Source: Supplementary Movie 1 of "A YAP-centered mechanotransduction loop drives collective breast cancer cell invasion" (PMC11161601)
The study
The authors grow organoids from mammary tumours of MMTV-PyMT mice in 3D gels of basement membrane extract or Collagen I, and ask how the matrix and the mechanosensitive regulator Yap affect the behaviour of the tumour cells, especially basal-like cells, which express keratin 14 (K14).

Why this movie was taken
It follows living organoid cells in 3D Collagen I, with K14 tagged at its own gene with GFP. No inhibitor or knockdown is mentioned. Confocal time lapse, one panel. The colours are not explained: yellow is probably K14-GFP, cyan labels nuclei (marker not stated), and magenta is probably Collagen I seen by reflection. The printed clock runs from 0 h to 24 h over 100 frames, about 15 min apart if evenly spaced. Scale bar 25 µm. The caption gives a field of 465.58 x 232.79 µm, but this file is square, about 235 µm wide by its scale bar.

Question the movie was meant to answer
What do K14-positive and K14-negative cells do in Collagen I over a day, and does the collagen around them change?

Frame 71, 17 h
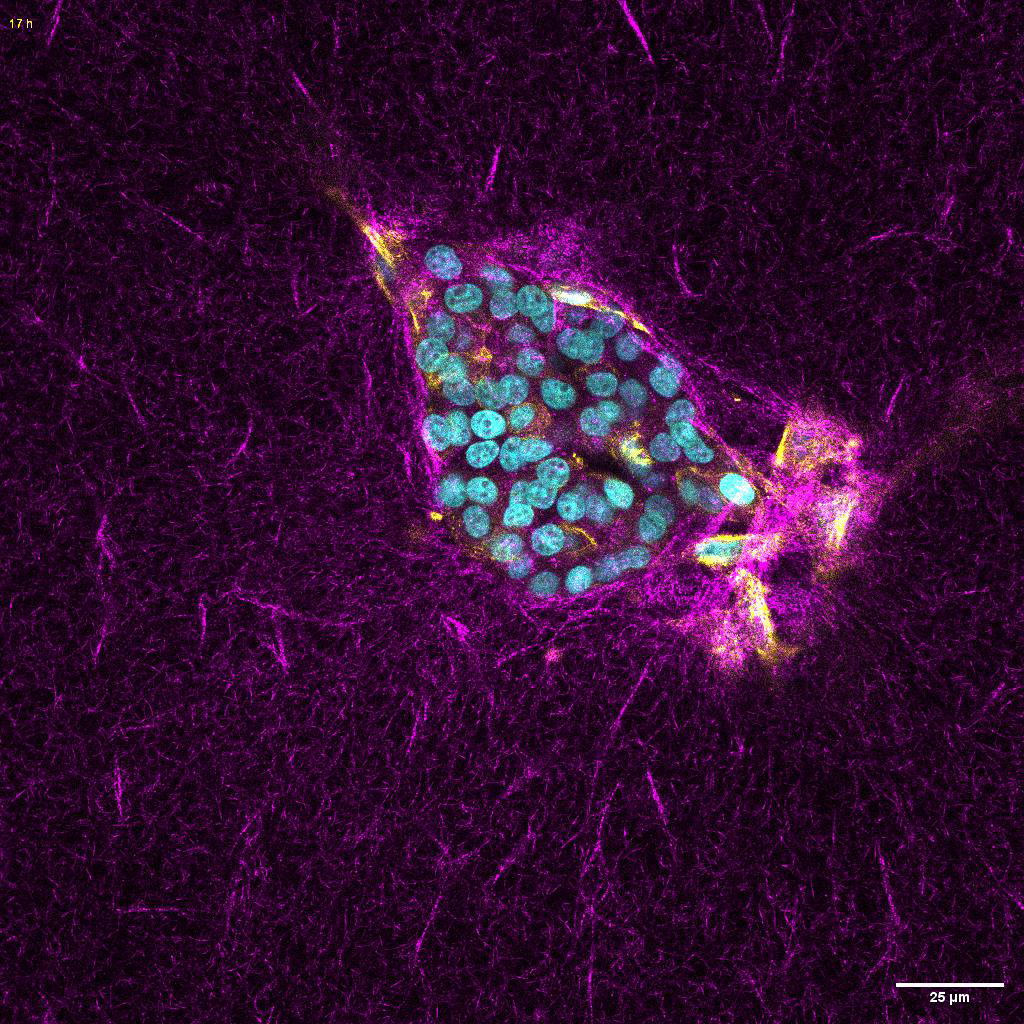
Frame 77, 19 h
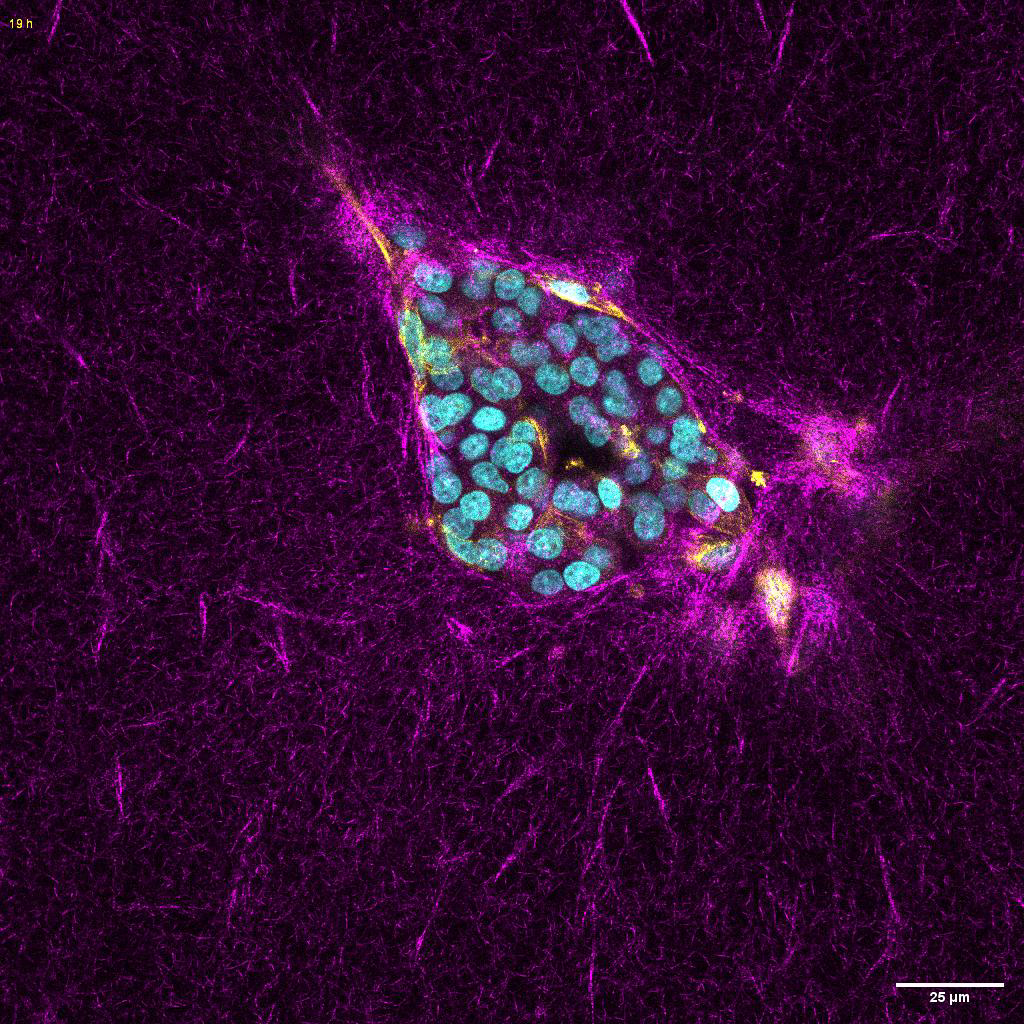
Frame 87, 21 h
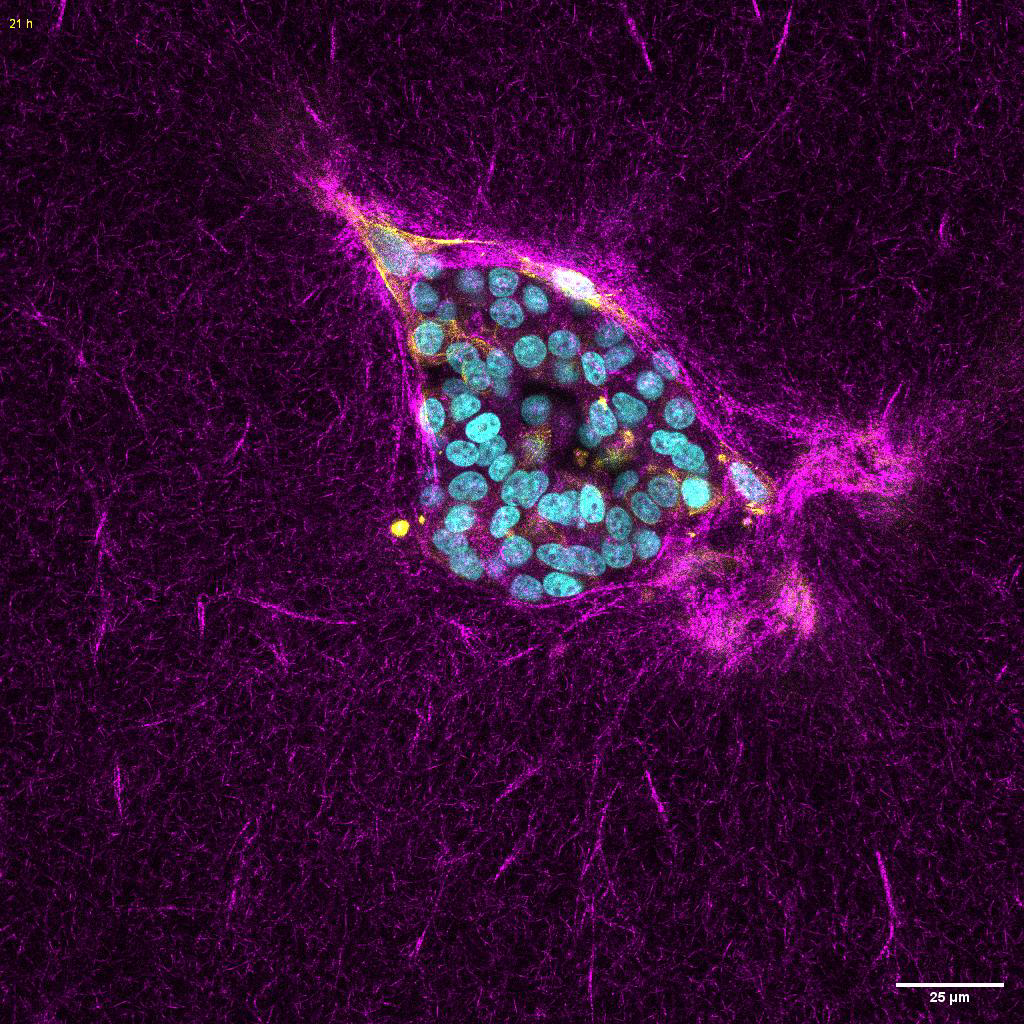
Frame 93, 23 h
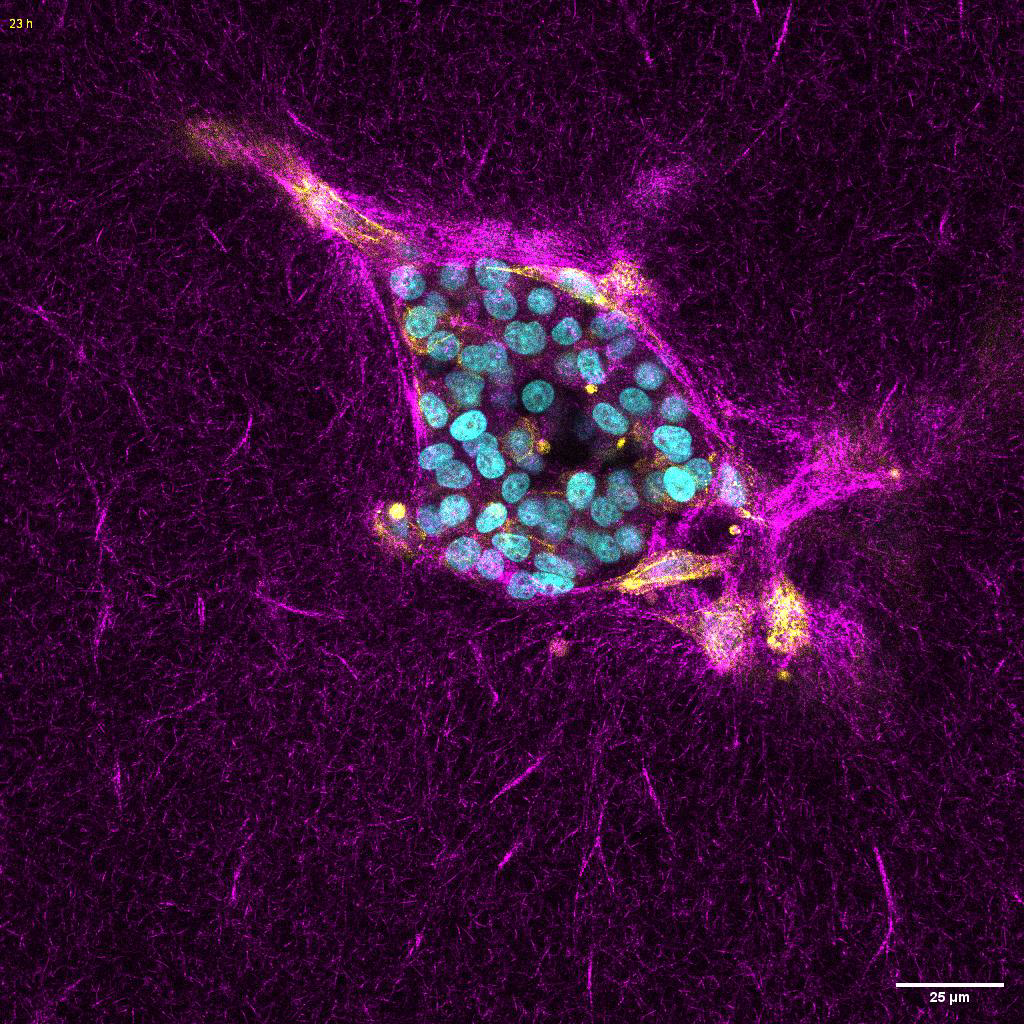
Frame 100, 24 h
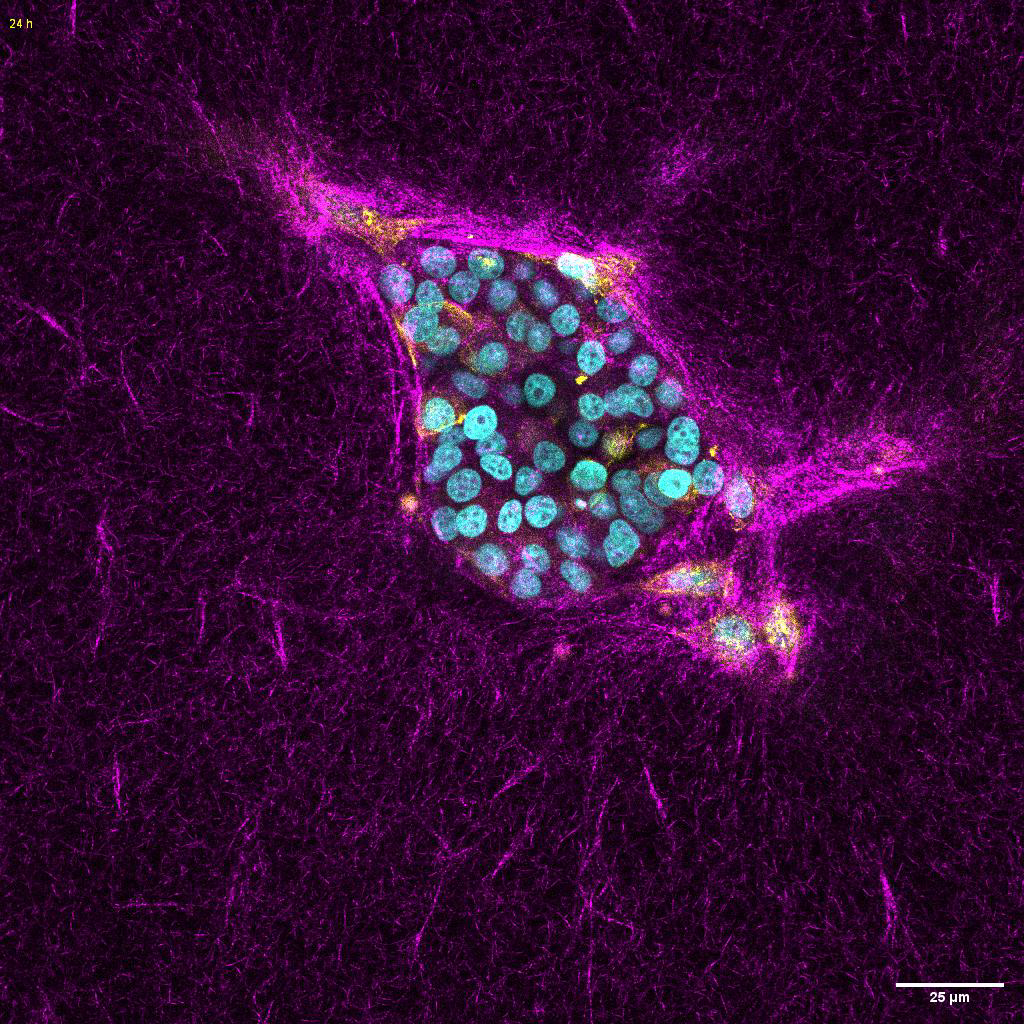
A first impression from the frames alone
An isolated patch of dense collagen signal appears in the gel ahead of a third outgrowth. Seen: from about frame 88 a blurred collagen-channel patch stands apart from the organoid, roughly 20-30 µm beyond the upper margin, with little K14 or nuclear signal in this plane. It persists to the end and seems to shift outward by several micrometres. It lies on the side where a K14-rich outgrowth emerges near frames 91-93. The notes do not mention it. Inference: it may be the tip of a protrusion above or below the slice, which would make this a third invasion site further along than it looks. It could also be collagen condensed at a distance by traction.

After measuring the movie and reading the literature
Collagen patch travels with dim nuclei outside organoid
In one tumour organoid, the blurred collagen patch that seems to float out in the gel moves outward with two dim nucleus-like spots that were overlooked, so it probably marks cells invading just off the imaged plane, not collagen condensing by itself at a distance.

What cannot be tested comes first: the movie is a single plane, so whether anything lies above or below it, and whether it joins the organoid, is inference. This is one patch in one organoid.

Late in the movie a blurred patch of collagen signal appears in the gel beyond the organoid's upper margin. The first reader saw little nuclear signal there and proposed either the tip of a protrusion outside the slice or collagen condensed at a distance.

The patch is real. It is seen from frames 87-88 to the end and moves outward about 10 µm in 2.9 hours. But it is not empty. Once the display colours are separated, two small cyan spots, the colour of nuclei, travel outward about 12 µm each over the same frames. One is 6-7 µm wide, like a nucleus, and the patch stays within 4 µm of its outer side in 13 of 13 frames. The same tracking rule finds none in eight control areas of gel at the thresholds used; at the loosest threshold it finds one. Fainter moving spots are present from about frames 70-76, some hours before the patch, and none at frames 52-64.

Colour leakage is unlikely: equally bright collagen elsewhere shows no typical cyan excess, though the cell-free samples are small, and one early spot lies where collagen is at background level. Nor is the patch a clump carried by the gel, because nearby gel shifts about 2 µm toward the organoid while the patch moves away.

Against this reading, focus changed near frame 86 and again at 94-96. The first may decide when the patch becomes visible, and the second may account for some of its brightening. Neither explains steady outward movement in between.

The best-supported explanation is at least two cells invading just off the imaged plane, with collagen signal beside them (0.9 for cells; 0.65 for a connected strand). Why collagen brightens there is untested. K14 cannot be read at the patch, and a faint yellow front failed its control test.

One other outgrowth here and one branch in Movie 2, by eye, show haze first and a nucleus later; Movies 3 and 4 cannot test it.

The source paper reports K14-led strands with collagen bundling and cites this movie, but the passages, six figures and supplements I read do not mention this event. Cells moving out while collagen is pulled in is known from mammary organoids and cancer spheroids. What remains is a caution: judging invasion sites from this one plane would miss these cells.

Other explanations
(1) Collagen condensed at a distance by traction, no cell: 0.04. For: gel is pulled inward. Against: two co-moving spots; patch moves against the gel.
(2) Pre-existing bundle drifting through focus: 0.03. For: focus changes at f86 and f94-96. Against: outward motion continues between them, f87-93, with cyan companions.
(3) Display bleed-through making the cyan: 0.02. Against: matched-magenta comparison and a spot at background magenta; limited by small cell-free samples.
The next two concern what kind of cells and overlap with the main explanation.
(4) Far tip of the K14-rich outgrowth seen in plane at f88-93: 0.15. Against: moving spots are in the gel from about f70-76, before it. A shared base off-plane is not excluded.
(5) Separate cells rather than a strand: 0.25. For: only two secure spots, no visible cytoplasm. Against: they move in line.

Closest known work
Nearest: PMC11161601 (source, opened in passages): K14-led multicellular strands with collagen remodelling in the same system. Left as new: only that this one patch in Movie 1 travels with two unmentioned nucleus-like spots.
PMC8115695 (opened in passages): normal human mammary organoids; tracked nuclei advance in branches while collagen is pulled toward tips and accumulates. Same kind of event; differs in cells and time scale.
PMC10605924 (opened in passages): cancer spheroid cells move outward while pulling collagen inward. Same opposite motions; differs in cells and basement-membrane coat.
PMC6042798 (opened in passages): K14+ 4T1 cells invade more in 3D; no matching event in the passages.
PMC10760762 (not opened, abstract only): leader cells on aligned collagen.

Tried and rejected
My earlier version counted a trailing third nucleus and a row from f68; both used faint peaks, where the gel gives false peaks, so I narrowed to two tracked spots. It also said the focus jump came only after the patch; a check shows another at f86, just before it. A yellow front in the kymograph failed a box test (1.8 sd). Null lines in a check crossed cells and are not used. A far spot at about 45 µm (0.5-1.1) is not counted. At threshold 1 one track jumps between spots over f70-100 and is not used as one cell. Magenta fit at f80 failed (26); template tracking in left gel failed (15), replaced by chained tracking (33). Checks crashed.

